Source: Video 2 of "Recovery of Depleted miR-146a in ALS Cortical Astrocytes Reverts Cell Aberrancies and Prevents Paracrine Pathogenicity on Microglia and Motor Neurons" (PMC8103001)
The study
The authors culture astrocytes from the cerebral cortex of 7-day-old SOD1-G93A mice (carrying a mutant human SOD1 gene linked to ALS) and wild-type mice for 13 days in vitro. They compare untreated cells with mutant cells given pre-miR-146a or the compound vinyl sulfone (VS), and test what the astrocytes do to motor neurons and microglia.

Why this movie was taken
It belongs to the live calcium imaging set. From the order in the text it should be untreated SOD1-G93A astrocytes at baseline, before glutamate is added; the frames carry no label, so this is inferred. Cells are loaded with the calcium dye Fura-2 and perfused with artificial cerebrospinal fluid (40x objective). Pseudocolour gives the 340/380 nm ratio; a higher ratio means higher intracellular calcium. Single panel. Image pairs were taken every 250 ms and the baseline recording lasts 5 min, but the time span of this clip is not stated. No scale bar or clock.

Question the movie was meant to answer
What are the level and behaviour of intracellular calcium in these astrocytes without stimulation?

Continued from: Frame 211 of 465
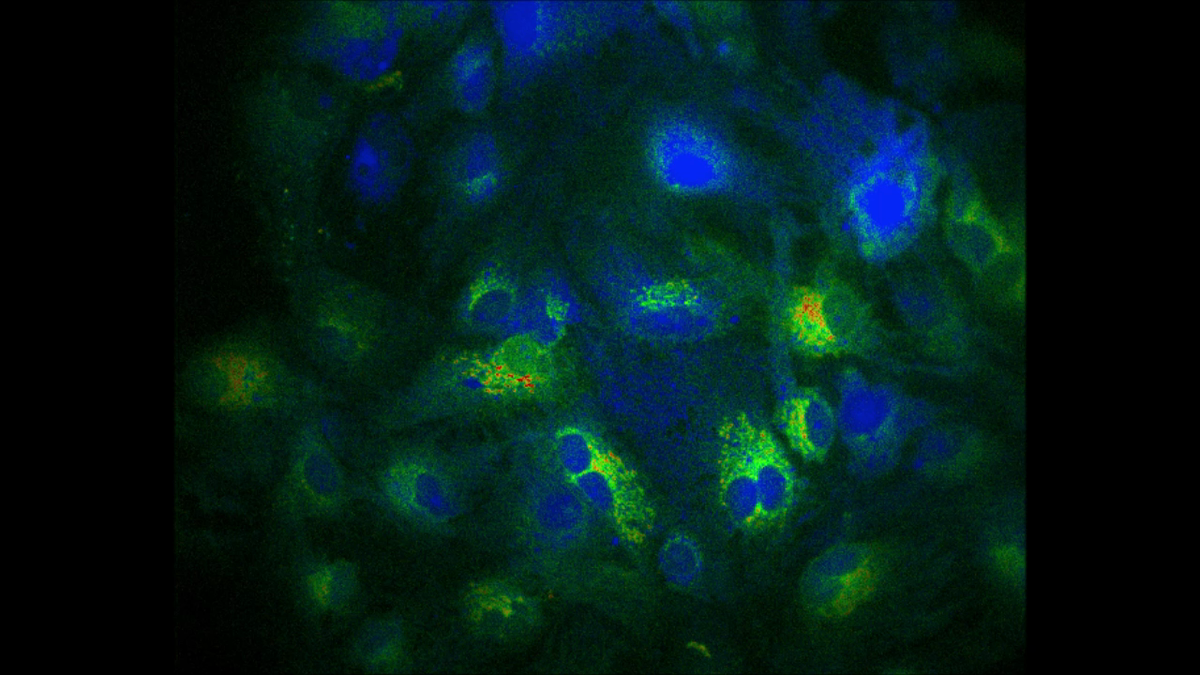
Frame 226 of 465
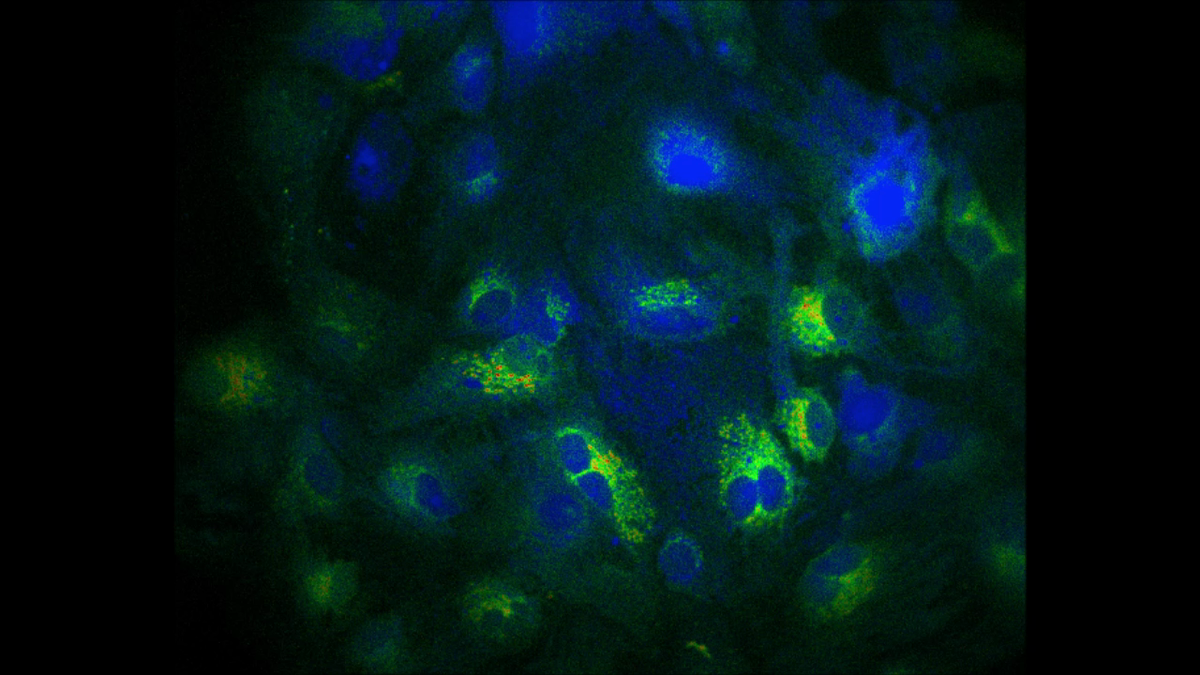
Both repeat calcium transients are now ending, so clearance by SERCA and plasma-membrane pumps again outpaces release or entry. By frame 226 the patch-bearing responder beside the long process has a nucleus near its low resting Fura-2 ratio and fewer very high spots in its patch. The farther astrocyte's nucleus and surrounding cytoplasm have also fallen. That cell stayed raised longer around frames 151-166, so duration varies within one cell as well as between cells, perhaps because IP3 production or store filling differs each time.

The thin cytoplasm across the process falls together with the patch-bearing responder, which fits its belonging to that cell or a coupled neighbour. The swollen tip stays at rest, so that cell's firing does not reliably bring a tip response.

The small process-bearing cell has a weak second transient: its nucleus, slightly up at frame 211, is clearly higher now and its patch has more very high spots. It follows the patch-bearing neighbour's onset, which would fit gap-junction or ATP input. Far away, a small astrocyte near the corner of the field, which also fired at frame 76, rises too.

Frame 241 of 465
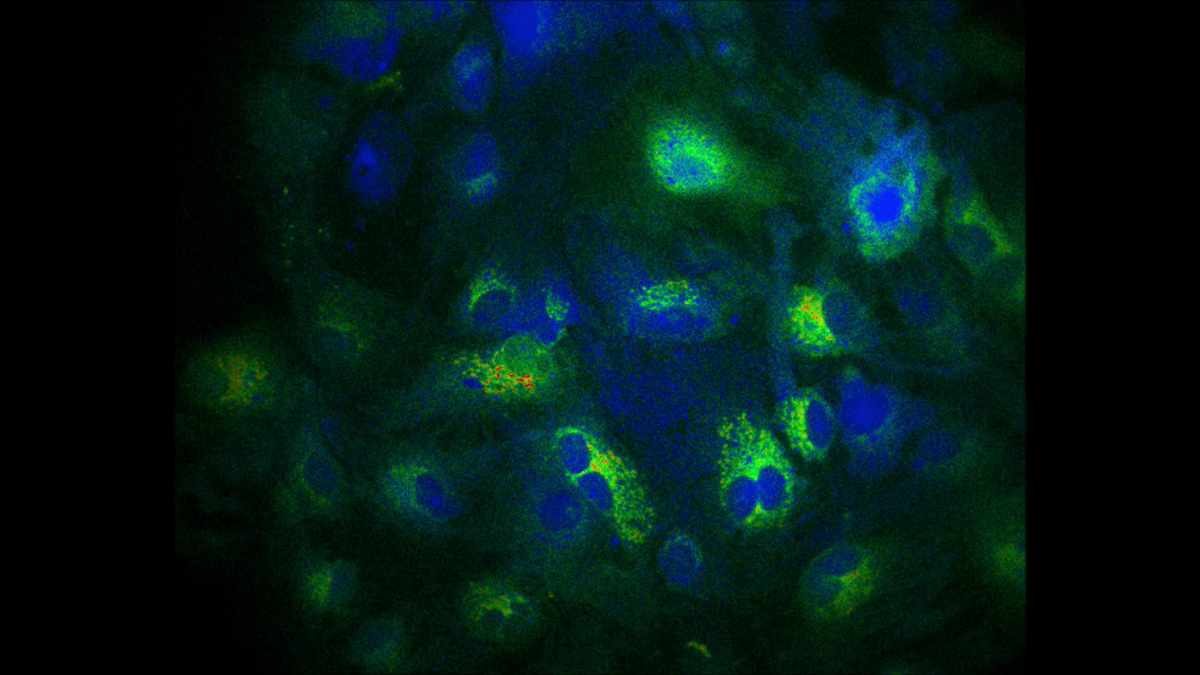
Both large low-calcium astrocytes, which first fired at different times, now have second transients almost together, so their stores too had recovered. By frame 241 the compact one, at rest at frame 231, has a high Fura-2 ratio through soma, nucleus and thin surrounding cytoplasm. The other, with broadly spread lacy cytoplasm, was already slightly raised on the side facing the compact cell at frame 226, and now rises around a nucleus that stays low. Its signal may be caught early, before calcium equilibrates across the nuclear envelope, or stay weaker and mainly cytoplasmic. Firing together suggests gap-junction or ATP input, possibly from the lacy cell, but their separate first events show that neither reliably triggers the other.

The farther astrocyte with the very high patch raises its nucleus again soon after its last event, with more very high spots, as if IP3-driven release had quickly resumed. The small process-bearing cell's nucleus is low by frame 241 and its patch less intense, which ends its weak transient. The swollen tip remains quiet.

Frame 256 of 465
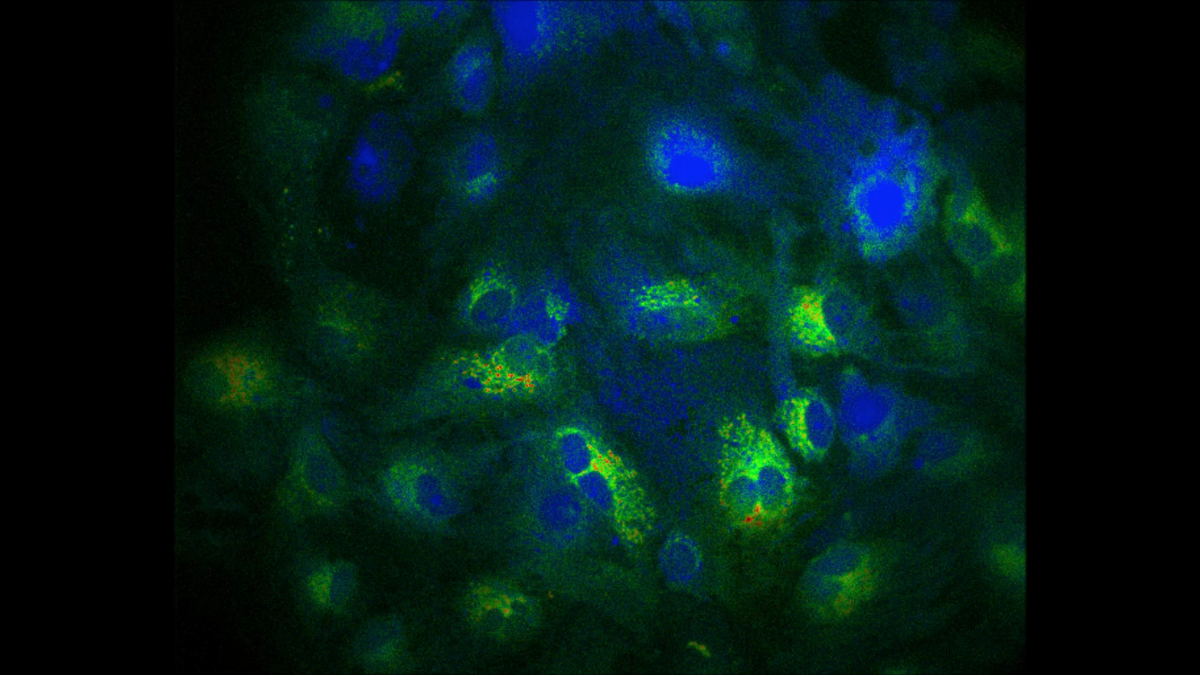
The central and round binucleate astrocytes now enter transients while the two large low-calcium cells clear theirs. The central cell's nucleus is low at frame 241. By frame 256 its nucleus and cytoplasm have a moderately higher Fura-2 ratio, highest toward one end, as in its first event. This repeat suggests a favoured release site there, perhaps clustered IP3 receptors, though one frame cannot show where the rise began. The binucleate cell raises both nuclei, with very high spots at one pole. Low-calcium cytoplasm between these two responders stays low, so direct spread is not evident.

The large cell with the raised nucleus returns it to rest within 15 frames. The lacy cell's nucleus stays low while its cytoplasm falls to a narrow perinuclear rim. That favours a weaker, mainly cytoplasmic event over an early-caught one, although a brief nuclear rise between these frames remains possible. The farther astrocyte with the very high patch is recovering again, its nucleus lower than before.

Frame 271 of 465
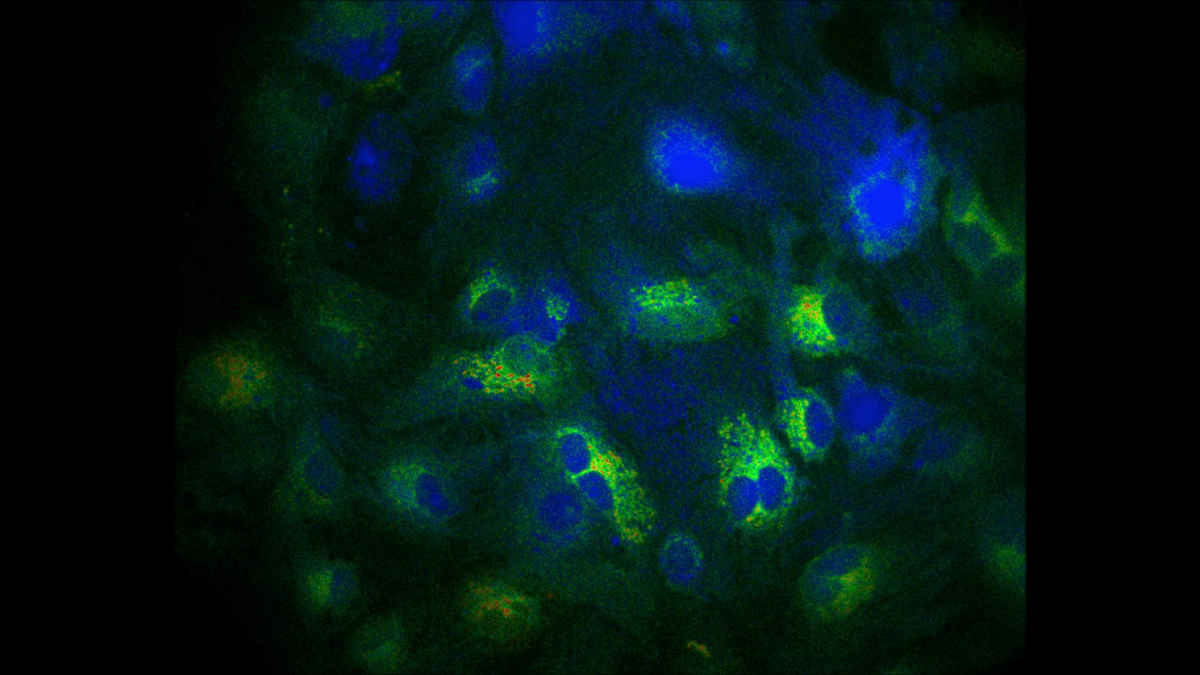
The central astrocyte sustains its second calcium transient while the round binucleate cell beyond it ends its own. In the central cell the Fura-2 ratio was highest toward one end at frame 256; by frame 271 that end has fallen somewhat, while the nucleus and perinuclear patch are higher and more evenly raised. Calcium rising first at the end and later through the soma would fit a favoured release site there, as would faster clearance from thin cytoplasm than from the nucleus.

Both nuclei of the binucleate cell are low by frame 271 and its polar very high spots have nearly gone, so that load was brief and its patch persists.

Two astrocytes near the lower edge of the field now fire, far from the central cell and with quiet cells between, which again looks like independent triggering. The lacy cell's perinuclear rim is back at its resting level. The farther astrocyte with the very high patch keeps a moderately raised nucleus, so its recovery has stalled, perhaps because release or entry still balances clearance.

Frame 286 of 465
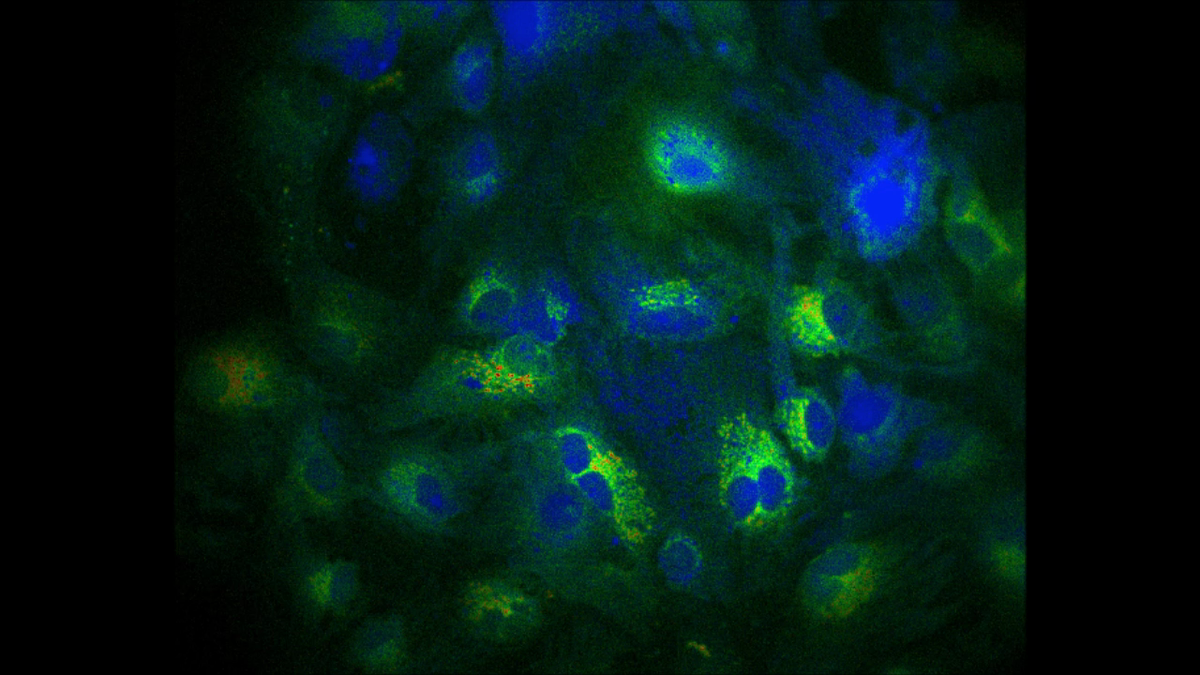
One of the two large low-calcium astrocytes, the compact one, begins a third spontaneous transient, so its stores can release again only about 45 frames after its second event was seen. The gap between its first two onsets was about 225 frames, so its firing is irregular rather than clock-like, as expected if IP3-receptor release starts by chance or by variable input. Its Fura-2 ratio is low at frame 271; by frame 286 the perinuclear cytoplasm is high, the nucleus raised less, and its thin cytoplasm is up broadly toward the central cell. Small low-ratio spots in the cytoplasm may be organelles or vesicles.

The lacy large cell stays low, so their near-simultaneous second events do not mean reliable coupling. The central cell has returned its nucleus and cytoplasm to rest while keeping its patch. Having fired first, it could have passed a delayed gap-junction or ATP signal to the large cell, but coincidence remains possible. The farther astrocyte with the very high patch still holds a moderately raised nucleus, so its clearance remains incomplete.

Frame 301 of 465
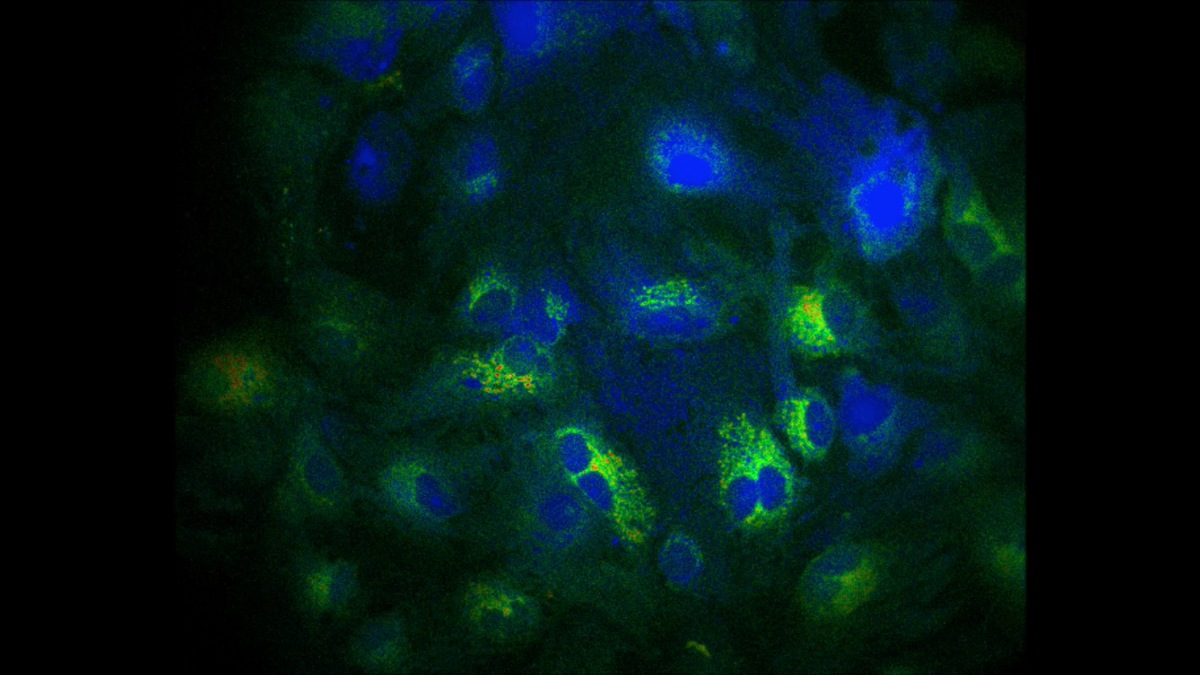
The compact large astrocyte ends its third transient, and no other cell clearly starts one. Its nucleus and thin cytoplasm, high at frame 286, are low by frame 301, and only a faint perinuclear ratio remains. The event is seen high in a single image, so its shape is unknown, but release or calcium entry must have shut off and SERCA and plasma-membrane pumps must have cleared the cell within two image intervals of its onset. Its second event was over equally soon, so brief events are reproducible in this cell and its long first one was the exception. Calcium-dependent inhibition of IP3 receptors or falling IP3 could end release.

The central astrocyte stays at rest throughout, although the firing cell's raised thin cytoplasm reached toward it, so this transient did not visibly recruit it.

The farther astrocyte with the very high patch resumes its stalled recovery: its nucleus falls to the lowest level it has yet reached, while many very high spots remain. With its nucleus lower, those spots again fit a standing organelle or compartmentalised-dye signal. Slight declines in several other cells are shared across the field and say nothing about calcium.

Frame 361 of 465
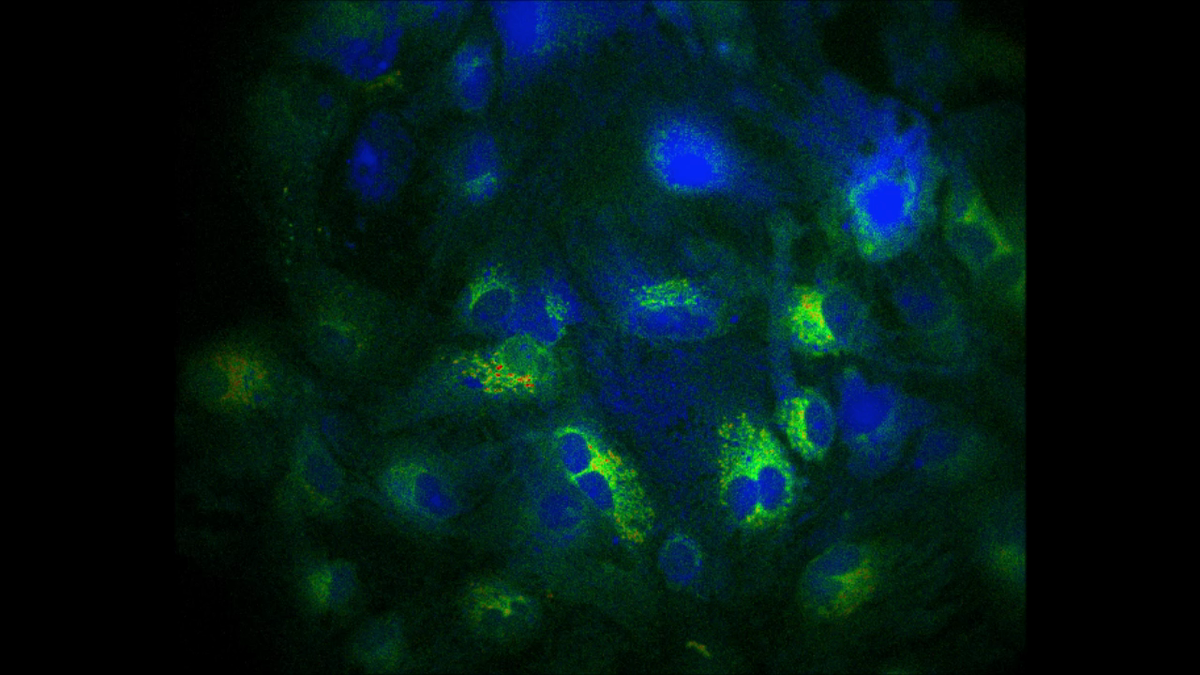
The astrocytes keep firing spontaneously, and one cell fires over and over at uneven intervals. The farther astrocyte with the very high patch has its nucleus raised again at frames 321 and 331, lower by 351, and up once more by 361. Its previous rise had come at frame 241, so it repeats often but not regularly, suggesting that IP3-driven release and refilling are cycling rather than failing to shut off.

At frame 331 the small oval astrocyte and two cells on the opposite side of the field also show high Fura-2 ratios, the smaller of these having fired at frames 76 and 226, while a lower-edge cell has been slightly raised since 321; all are lower by 351. Quiet cells separate several of them, so this overlap does not establish a wave.

The compact large astrocyte has a fourth event by frame 351: its cytoplasm rises around a nucleus that is barely raised, then is near rest by 361. Unlike its earlier soma-wide events, this one was probably weaker or briefer. By 361 the lacy cell rises at one perinuclear pole with its nucleus still low, either a local release or the start of a wider transient. The central cell stays at rest.

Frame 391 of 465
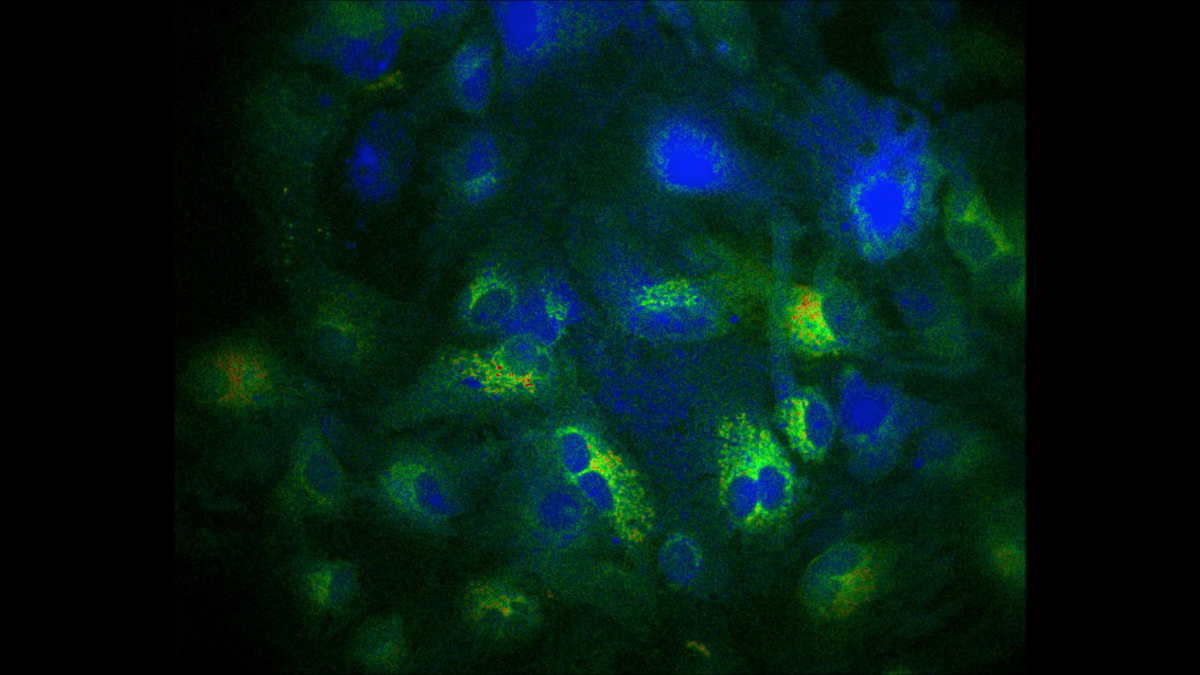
The lacy large astrocyte turns its earlier one-sided rise into a soma-wide calcium transient, with the pole that was raised at frame 361 probably acting as the initiation site. Its Fura-2 ratio is high through soma and thin cytoplasm at frame 376, still strongest toward that pole and lower but clearly raised in the nucleus, then near rest by 391. Its previous event left the nucleus low, so how far calcium spreads varies within one cell, perhaps with the amount of IP3-driven release. The quick fall suggests that release or entry shut off and clearance took over. The compact large cell stays at rest throughout.

The patch-bearing responder beside the long process begins a fourth event by 391, with more very high spots and a modest nuclear rise. Thin cytoplasm across the process rises with it again, more strongly than the nucleus, which strengthens the case for one cell or reliable coupling. The swollen tip and central cell nucleus do not join. The farther astrocyte's nucleus is falling again, ending another cycle.

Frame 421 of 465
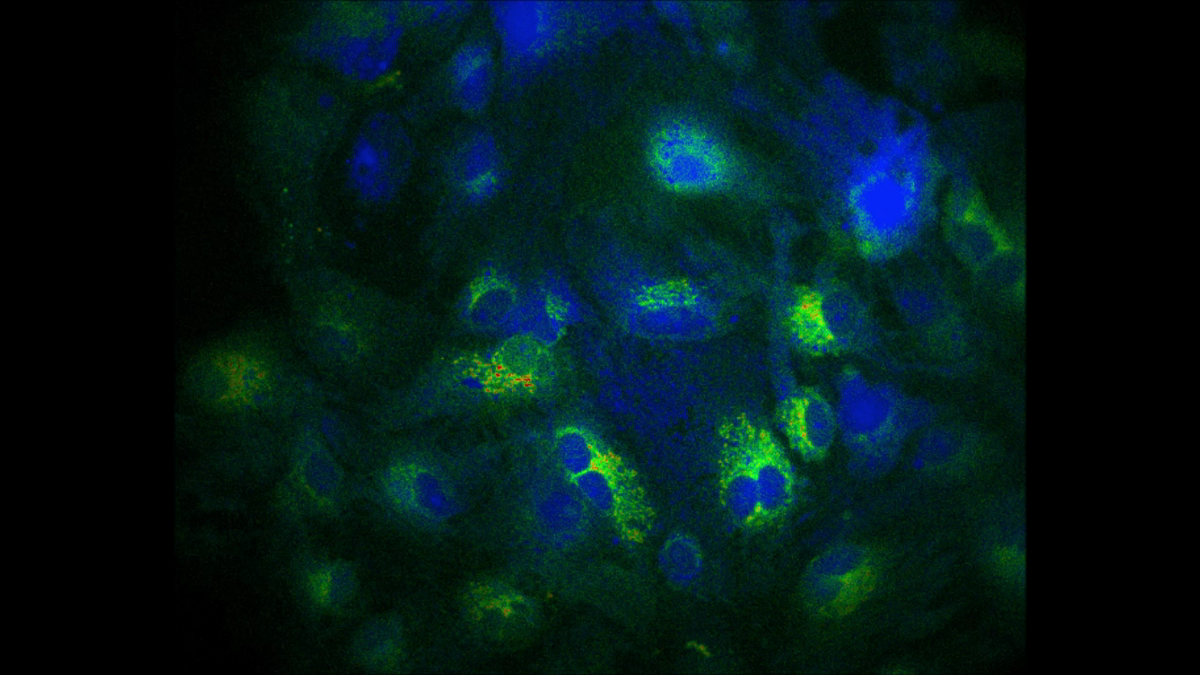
Calcium activity continues as the patch-bearing responder's fourth event ends. Its thin cytoplasm across the process fades by frame 406, while its nucleus stays raised through frame 411 and is low by 421, as expected if thin cytoplasm clears faster. The central astrocyte beside that cytoplasm has a low nucleus at frame 391, is raised through nucleus and cytoplasm at 406 and 411, and is at rest again by 421. Gap-junction or ATP input could explain this, but at frames 121 and 136 the central cell was the first of the two to fire, and the responder's third event had no prompt follower there. Two astrocytes near the lower edge also fire at 406, too far off to be part of this pair.

The compact large cell then begins a fifth event. Its side away from the central cell is slightly raised at 406 and 411, as is thin cytoplasm beyond it; by 421 the soma is high and its nucleus raised too. That direction suggests a local start rather than direct input from the central cell.

The farther astrocyte's nucleus has risen again, continuing its cycling, and the lacy cell rises slightly at one pole, its nucleus still low.

